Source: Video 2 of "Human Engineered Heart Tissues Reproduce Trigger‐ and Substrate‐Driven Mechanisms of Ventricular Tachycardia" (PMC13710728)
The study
The authors build small three-dimensional heart tissues from human iPSC-derived cardiomyocytes and primary human ventricular cardiac fibroblasts (3:1) in collagen gel, held between flexible silicone (PDMS) pillars, and test whether they can be used to study mechanisms of ventricular arrhythmia.

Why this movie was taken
It is part of the basic description of contractile function in tissues about 1 month old, with no drug or injury. Field electrical stimulation was given at 1, 2 and 3 Hz, 60 s each, at 37°C in maturation medium. Imaging is brightfield with a 4X objective, acquired at 200 frames per second; no fluorescent marker. Left panel: raw video. Middle: the same video with the BeatProfiler software's tracking of the pillar heads overlaid. Right: calculated force (µN) against time (s); the orange dashed line is the baseline at 1 Hz. The printed clock runs from 0 to about 179 s. No scale bar.

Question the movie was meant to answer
Can pillar movement be tracked to measure contraction, and how does the tissue's force behave at each pacing frequency?

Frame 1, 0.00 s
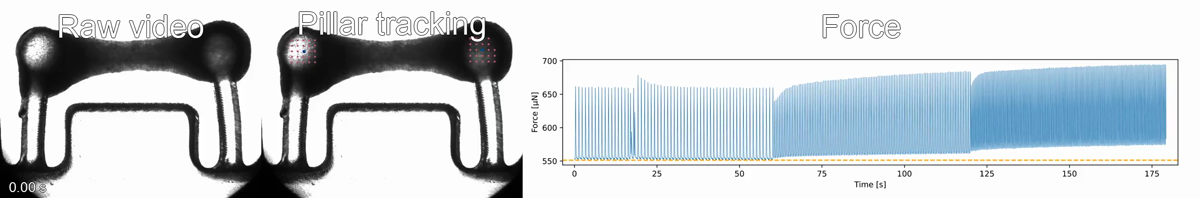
This engineered heart tissue is a miniature muscle strip of human iPSC-derived cardiomyocytes and ventricular fibroblasts that have compacted a collagen gel around two flexible silicone pillars. The dense, light-blocking band, narrowed at mid-span and bulky around each pillar head, fits a gel that the cells have pulled together and anchored at both ends. When a field pulse depolarises the cardiomyocytes, calcium enters through L-type channels and triggers more release from the sarcoplasmic reticulum. Myosin then pulls on actin, and the shortening tissue draws the pillars together. As calcium is cleared, the muscle relaxes and the pillars spring back. Pillar bending therefore reports force, while the pillars act as an elastic load.

Pacing at 1, 2 and 3 Hz asks how calcium handling and relaxation cope as the time between beats shrinks, and whether force rises with rate, as in healthy adult human ventricle.

The tissue is at the start of 1 Hz pacing and already under tension: both pillars lean inward, and the diastolic baseline is about 550 µN. This tone probably combines fibroblast contractility, remodelled matrix and passive cardiomyocyte stiffness. The plot, printed in full from the start, shows early 1 Hz beats peaking near 660 µN, so each twitch adds only about 110 µN to a much larger resting load.

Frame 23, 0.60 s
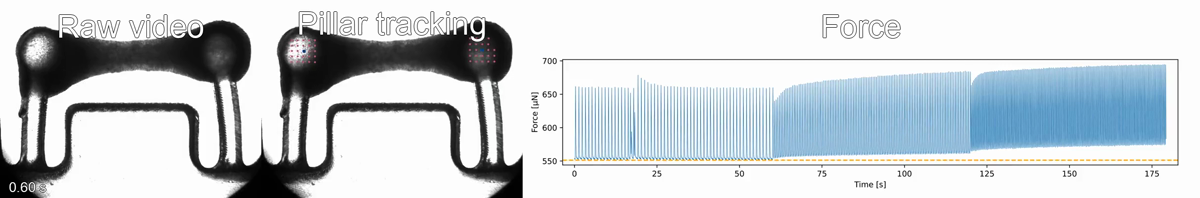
The tissue completes one full twitch here, shortening and then relaxing well within the 1 s pacing interval. By 0.30 s the cardiomyocytes have drawn both pillar heads inward, one of them about one and a half times as far as the other, as if the two ends differ in stiffness or in how the tissue grips them. The middle of the strip dips toward the base, upper and lower edges together, while the heads themselves barely descend. The bending pillars probably tilt inward at their tips and so bow the strip between them. Both ends move, so the tissue contracts as one unit, as expected if gap junctions and the field pulse activate the cells nearly together.

By 0.60 s the heads and mid-span are back at their starting positions. Calcium has probably been cleared by then, mainly by SERCA and the sodium-calcium exchanger, letting cross-bridges detach while the bent pillars re-stretch the muscle. The inward lean that remains is the resting tension.

Mechanical recovery within 0.3 s of a contracted state leaves a long rest at 1 Hz, but little spare time at 3 Hz, where beats come every 0.33 s.

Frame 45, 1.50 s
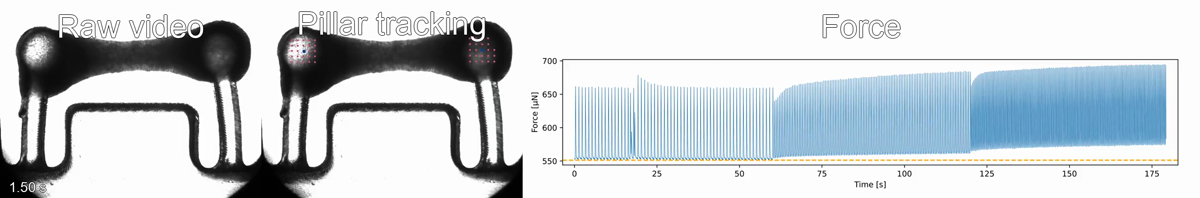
The tissue rests, beats again and has almost finished relaxing by 1.50 s. From 0.60 to 0.90 and 1.20 s the pillar heads and mid-span hold the same diastolic position, which fits cardiomyocytes that have finished clearing calcium and are waiting for the next stimulus, with no visible spontaneous beat or slow after-contraction. The resting inward lean also holds, as expected if diastolic tension comes mainly from matrix, fibroblasts and passive stiffness.

At 1.50 s the strip is still slightly shortened, with about a tenth of the inward travel seen at 0.30 s. This is the tail of a beat. At 1 Hz, the twitch seen at 0.30 s should recur near 1.30 s, between two sampled moments, and the force trace shows regular early beats. The twitch therefore begins after 1.20 s and is nearly over by 1.50 s, so it lasts about 0.3 s. That could only just fit the 3 Hz interval, with little true rest.

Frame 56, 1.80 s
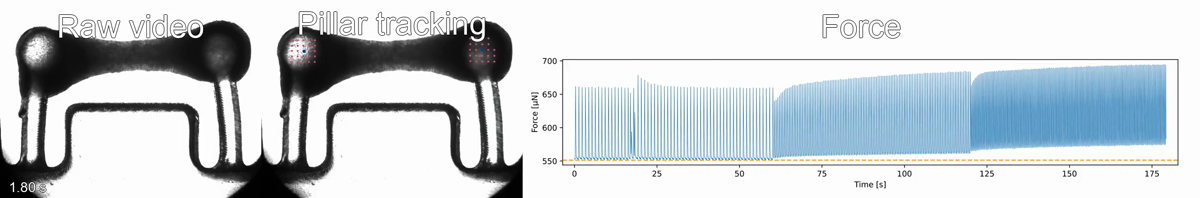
The tissue completes its relaxation and stays in diastole: the slight shortening left at 1.50 s has gone by 1.80 s, when the pillar heads and strip edges are at their resting positions. A quiet phase is expected here, because at 1 Hz the contraction seen at 0.30 s should next recur near 2.30 s. The cardiomyocytes are therefore probably repolarised, with cytosolic calcium low enough that few cross-bridges cycle, while the tissue's resting tension keeps the pillars bent.

If pacing is regular, this moment falls about 0.5 s after the unseen contraction near 1.30 s. The last tenth of the twitch thus takes a little longer to release than the bulk of it, but no tension creeps on beyond that, in line with early force minima that return to the 1 Hz baseline. A brief extra beat between the two moments would be missed, but the evenly spaced early force peaks argue against one.

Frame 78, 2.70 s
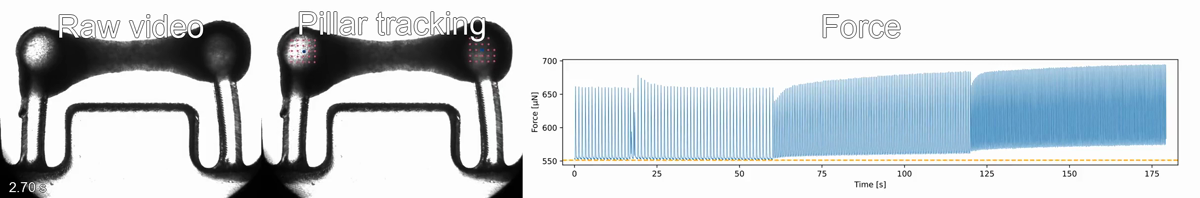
The tissue beats again here: relaxed at 2.10 s, it has shortened by 2.40 s, with both pillar heads drawn inward and the mid-span dipping toward the base, and by 2.70 s it is back at its diastolic position. The whole strip again moves as one unit, so the cardiomyocytes are probably still activated nearly together by each pulse. In a control tissue from the same study, mapped optically under field stimulation, voltage and calcium do rise together from end to end.

This beat supports the earlier inference of regular 1 Hz capture. If pacing is exact, 2.40 s lies 0.1 s later in the cycle than the contraction at 0.30 s, and 1.50 s another 0.1 s later. Read as one twitch, shortening falls from its value at 0.30 s to about 70% of it, then to about 10%, and to nearly nothing by 0.60 s. Most of the release therefore takes about 0.1 s and the last tenth roughly another 0.1 s. Such a quick release suggests brisk calcium removal and cross-bridge detachment, helped by pillar recoil.

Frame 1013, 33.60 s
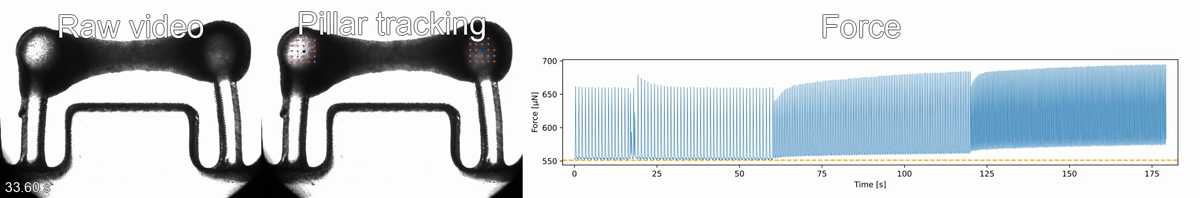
The tissue holds a steady 1 Hz working state for about half a minute, apart from one brief disturbance. At rest it has the same shape and pillar lean as at 2.70 s, so passive tension has not drifted. It still twitches as one unit: shortening is strong at 31.20 s, smaller at 33.30 s and almost gone at 32.40 s, which samples one repeating twitch at successive phases and supports the rapid release inferred earlier.

Between 17 and 19 s the tissue beats out of turn. The force trace shows two extra beats, near 17.0 and 18.0 s, each about a quarter of a second ahead of the expected pulse. The twitches at the pulse times that follow are cut down to roughly 40 and 70 µN. The strip itself is shortened at both 18.0 and 18.3 s while the base stays still, which a single 1 Hz twitch cannot produce, so this is real contraction, not a tracking fault. The next on-time beat reaches about 680 µN and the excess decays to 660 µN over several seconds. This resembles extrasystoles with post-extrasystolic potentiation: a too-early beat is weak because calcium release has not recovered, and a following beat is stronger (PMC13526725). Pacing resumes in its old rhythm, so spontaneous activity is likely, though stray stimuli cannot be excluded.

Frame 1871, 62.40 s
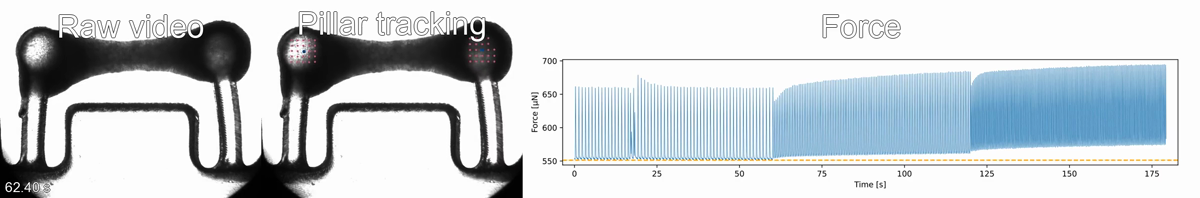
The tissue has switched to 2 Hz and its cardiomyocytes follow the faster rhythm. The strip is shortened at 60.6, 61.2 and 62.1 s, and relaxed at 60.9, 61.5 and 62.4 s. Brief twitches 0.5 s apart explain this pattern; twitches 1 s apart cannot. The resting shape and pillar lean match those at 33.60 s, so relaxation remains visibly near complete between beats.

The force trace shows what the change costs at first: peaks fall from about 660 to 640 µN near 60 s, then climb again over several seconds. With less time between beats, release channels and calcium stores have probably not fully recovered, so early twitches weaken. More frequent calcium entry then probably loads the sarcoplasmic reticulum, starting a positive staircase. Diastolic force rises only a few µN, too little to see in the pillars, perhaps from slightly incomplete calcium removal or relaxation.

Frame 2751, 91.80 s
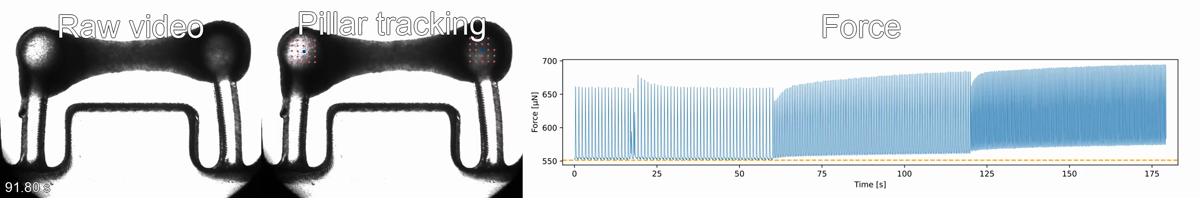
Half a minute into 2 Hz pacing, the tissue has more than recovered its early loss of force. Peaks have climbed to about 675 µN over a diastolic level just under 560 µN, so each twitch adds roughly 115-120 µN, against about 107 µN at 1 Hz and 88 µN just after the switch. This supports the positive staircase proposed earlier and gives a modest positive force-frequency response, as in healthy adult ventricle.

The force rises quickly for several seconds, then creeps upward. The fast phase may reflect sarcoplasmic reticulum refilling, but healthy human trabeculae keep a positive force-frequency response even with that store blocked (PMC6198135), so more calcium entry per second may matter as much. The slow phase may come from sodium accumulation, which limits calcium export by the exchanger, or from CaMKII speeding SERCA uptake.

The cardiomyocytes still follow the pulses: the strip shortens almost fully at 88.5, 90.0 and 91.5 s, three 2 Hz cycles apart, and recovers between. At rest both pillar heads now sit very slightly further in than at 1 Hz, by about 5% of a 1 Hz twitch, while the base has not moved. The small diastolic rise is therefore real bending of the pillars, from slightly incomplete relaxation, rising tone or slow creep of the silicone.

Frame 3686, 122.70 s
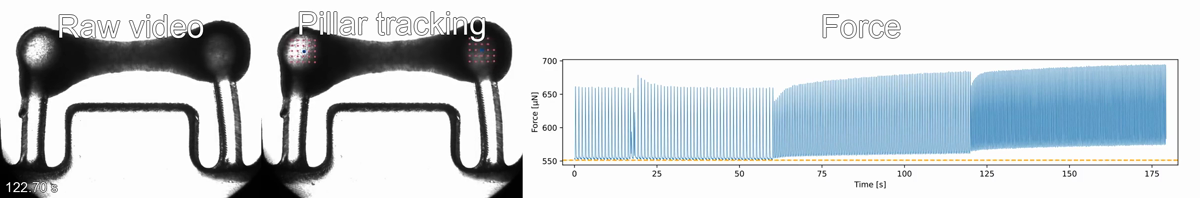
The tissue has switched to 3 Hz and its cardiomyocytes keep up. The strip is most shortened near 120.9 s, appears to release by 121.8 s, and then seems to shorten slowly again through 122.70 s. Views 0.3 s apart are slightly less than one 0.33 s beat apart, so each one samples the next beat a little earlier in its twitch. The sequence therefore shows the twitch running backward: the apparent fall is really the quick rise of force, and the apparent slow climb is really the tail of relaxation.

The force trace repeats the 2 Hz pattern. Peaks drop from about 683 to 664 µN at 120 s, then climb back towards 680 within about 5 s. Incomplete recovery of calcium release probably weakens the first beats, before more frequent calcium entry reloads the sarcoplasmic reticulum.

The cost now shows more in diastole: minimum force rises from about 562 to 565-567 µN within the first seconds, so the initial twitch is only about 100 µN, against 120 µN before. At its most relaxed the strip now stops short of its 1 Hz resting position by about a tenth of a 1 Hz twitch. A step at the rate change favours incomplete relaxation, as the next beat begins before the last has fully let go.

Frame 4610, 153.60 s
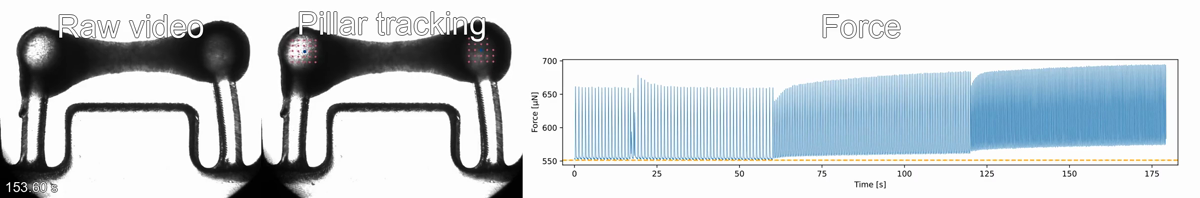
Half a minute into 3 Hz pacing, the tissue has restored its twitch and still captures the rhythm. Peaks have crept from about 680 to 690 µN, while minimum force has risen from about 567 to 572 µN, so each beat adds roughly 117 µN. That is about the same as late 2 Hz, so developed force seems to have plateaued: much of the higher peak rides on raised diastolic tension.

Assembled from many beats, the twitch fills most of the cycle. The strip is measurably shortened for about 0.21 s of each 0.33 s and pauses for only about 0.08 s before the next rise. The cells fit the beat in by quickening: half-relaxation takes about 0.07 s, against 0.08 s at 1 Hz, and the width at half height falls from 0.15 to 0.12 s. This resembles frequency-dependent acceleration of relaxation, which has been attributed to faster SERCA uptake (PMC2688131).

The acceleration is not quite enough. At its most relaxed, near 152 s, the strip sits inside its 1 Hz resting position by about a sixth of a 1 Hz twitch, with both heads drawn in and the base still, so diastolic tone has truly risen or the silicone has crept. By 153.6 s it is partly shortened again. Successive beats trace one smooth twitch, which argues against mechanical alternans.

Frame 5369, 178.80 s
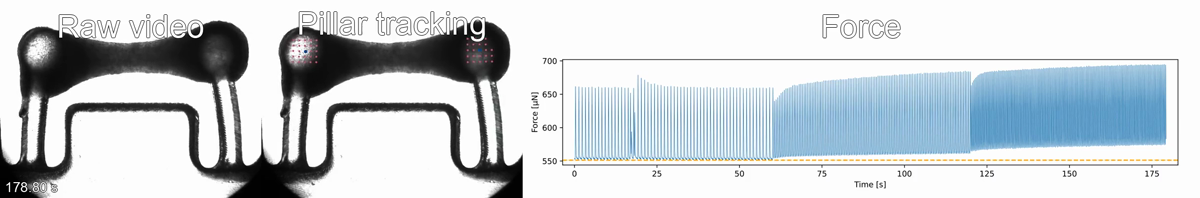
The tissue ends the recording still capturing 3 Hz pacing and close to steady state. Peaks gain only a few µN, to about 694 µN, while minimum force edges to about 574 µN. Developed force therefore stays near 118-120 µN, supporting the plateau: more calcium per beat may be balanced by limits on refilling and relaxation.

Over the last few seconds the strip seems to relax, rest and shorten once, and at 178.80 s it is close to full contraction, its mid-span dipping toward the base, which stays still. This is again the 3 Hz twitch stepped through in reverse, and its unbroken regularity shows that almost no beat is lost. The strip still pauses between beats, which argues against tetanic fusion. Its resting position, however, is now drawn in by about a fifth of a 1 Hz twitch, in step with the rise of about 20 µN in minimum force. Both heads share this shift, so it is more likely raised diastolic tone, from calcium and sodium loading or incomplete relaxation, than an error of tracking; slow creep of the silicone remains possible.

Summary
Human iPSC-derived cardiomyocytes and ventricular fibroblasts form a compact muscle strip anchored on two flexible pillars. Resting tension, probably from matrix, fibroblasts and passive stiffness, bends the pillars to about 550 µN. Each field pulse presumably triggers calcium release and cross-bridge cycling across the strip, drawing both pillar heads inward and bowing the strip toward the base; pillar recoil helps re-stretch it. At 1 Hz (0-60 s), twitches added about 107 µN and lasted about 0.26 s, apart from two extra beats near 17 and 18 s followed by stronger beats. At 2 Hz (60-120 s), the twitch first fell to about 88 µN, then grew to about 120 µN. At 3 Hz (120-179 s), it dipped to about 100 µN and recovered to about 118-120 µN, while minimum force rose to about 574 µN. The twitch also became briefer, about 0.21 s at 3 Hz. The broad 3 Hz bands in the kymograph are sampling aliases that show the twitch in reverse, but their even spacing fits steady capture. The tissue paused between beats at every rate, but at 3 Hz it stopped short of its 1 Hz resting position by up to a fifth of a 1 Hz twitch.

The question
Yes, pillar movement can be tracked. The grid stays on both pillar heads at 0.00, 1.80, 33.60, 122.70 and 178.80 s, and the movement of the tissue's own edges (for example at 0.30, 2.40 and 178.80 s) reproduces the trace: the rates, the relative twitch sizes, the extra beats and the diastolic rise. Developed force is about 107 µN at 1 Hz and 118-120 µN late in 2 and 3 Hz: a modest positive response that plateaus. Each rate increase first weakens the twitch, and peak and minimum force both creep upward. The movie answers the tracking question clearly and the force question partly. It shows one tissue, one ascending sequence and no return to 1 Hz, so rate and elapsed time are mixed; it cannot verify the force calibration.

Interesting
1. Two extra beats near 17.0 and 18.0 s arrive about a quarter of a second before the expected pulses, the twitches at those pulse times are cut down, and the next beat reaches about 680 µN and decays over seconds. The strip visibly shortens out of turn at 18.0 and 18.3 s with the base still, so a tracking artefact is unlikely. This fits extrasystoles with post-extrasystolic potentiation, relevant to arrhythmia. Confidence is high that the beats are real and moderate that they are spontaneous, since stray stimuli are possible. Voltage and calcium imaging with a stimulus log, then programmed premature pulses, would test it.

2. At 60 and 120 s, twitches fall at once and recover over seconds. Incomplete recovery of calcium release, then store loading, could explain this. The pattern is certain in the trace; the mechanism is moderately likely, because human trabeculae keep a positive force-frequency response with the store blocked (PMC6198135). Calcium imaging, caffeine-releasable store measurements and partial SERCA inhibition would test it.

3. Minimum force steps up at 120 s and creeps upward throughout faster pacing, while the late 3 Hz twitch stays flat and grows briefer. Both pillar heads move inward at rest while the base stays put, so tracking drift is unlikely. Incomplete relaxation probably explains the step; calcium or sodium loading, resting tone or silicone creep could explain the slow part. Confidence is moderate for the step and low for the cause of the creep. Returning to 1 Hz, randomising rate order, loading bare pillars at matched rates, and applying a myosin inhibitor would separate these.

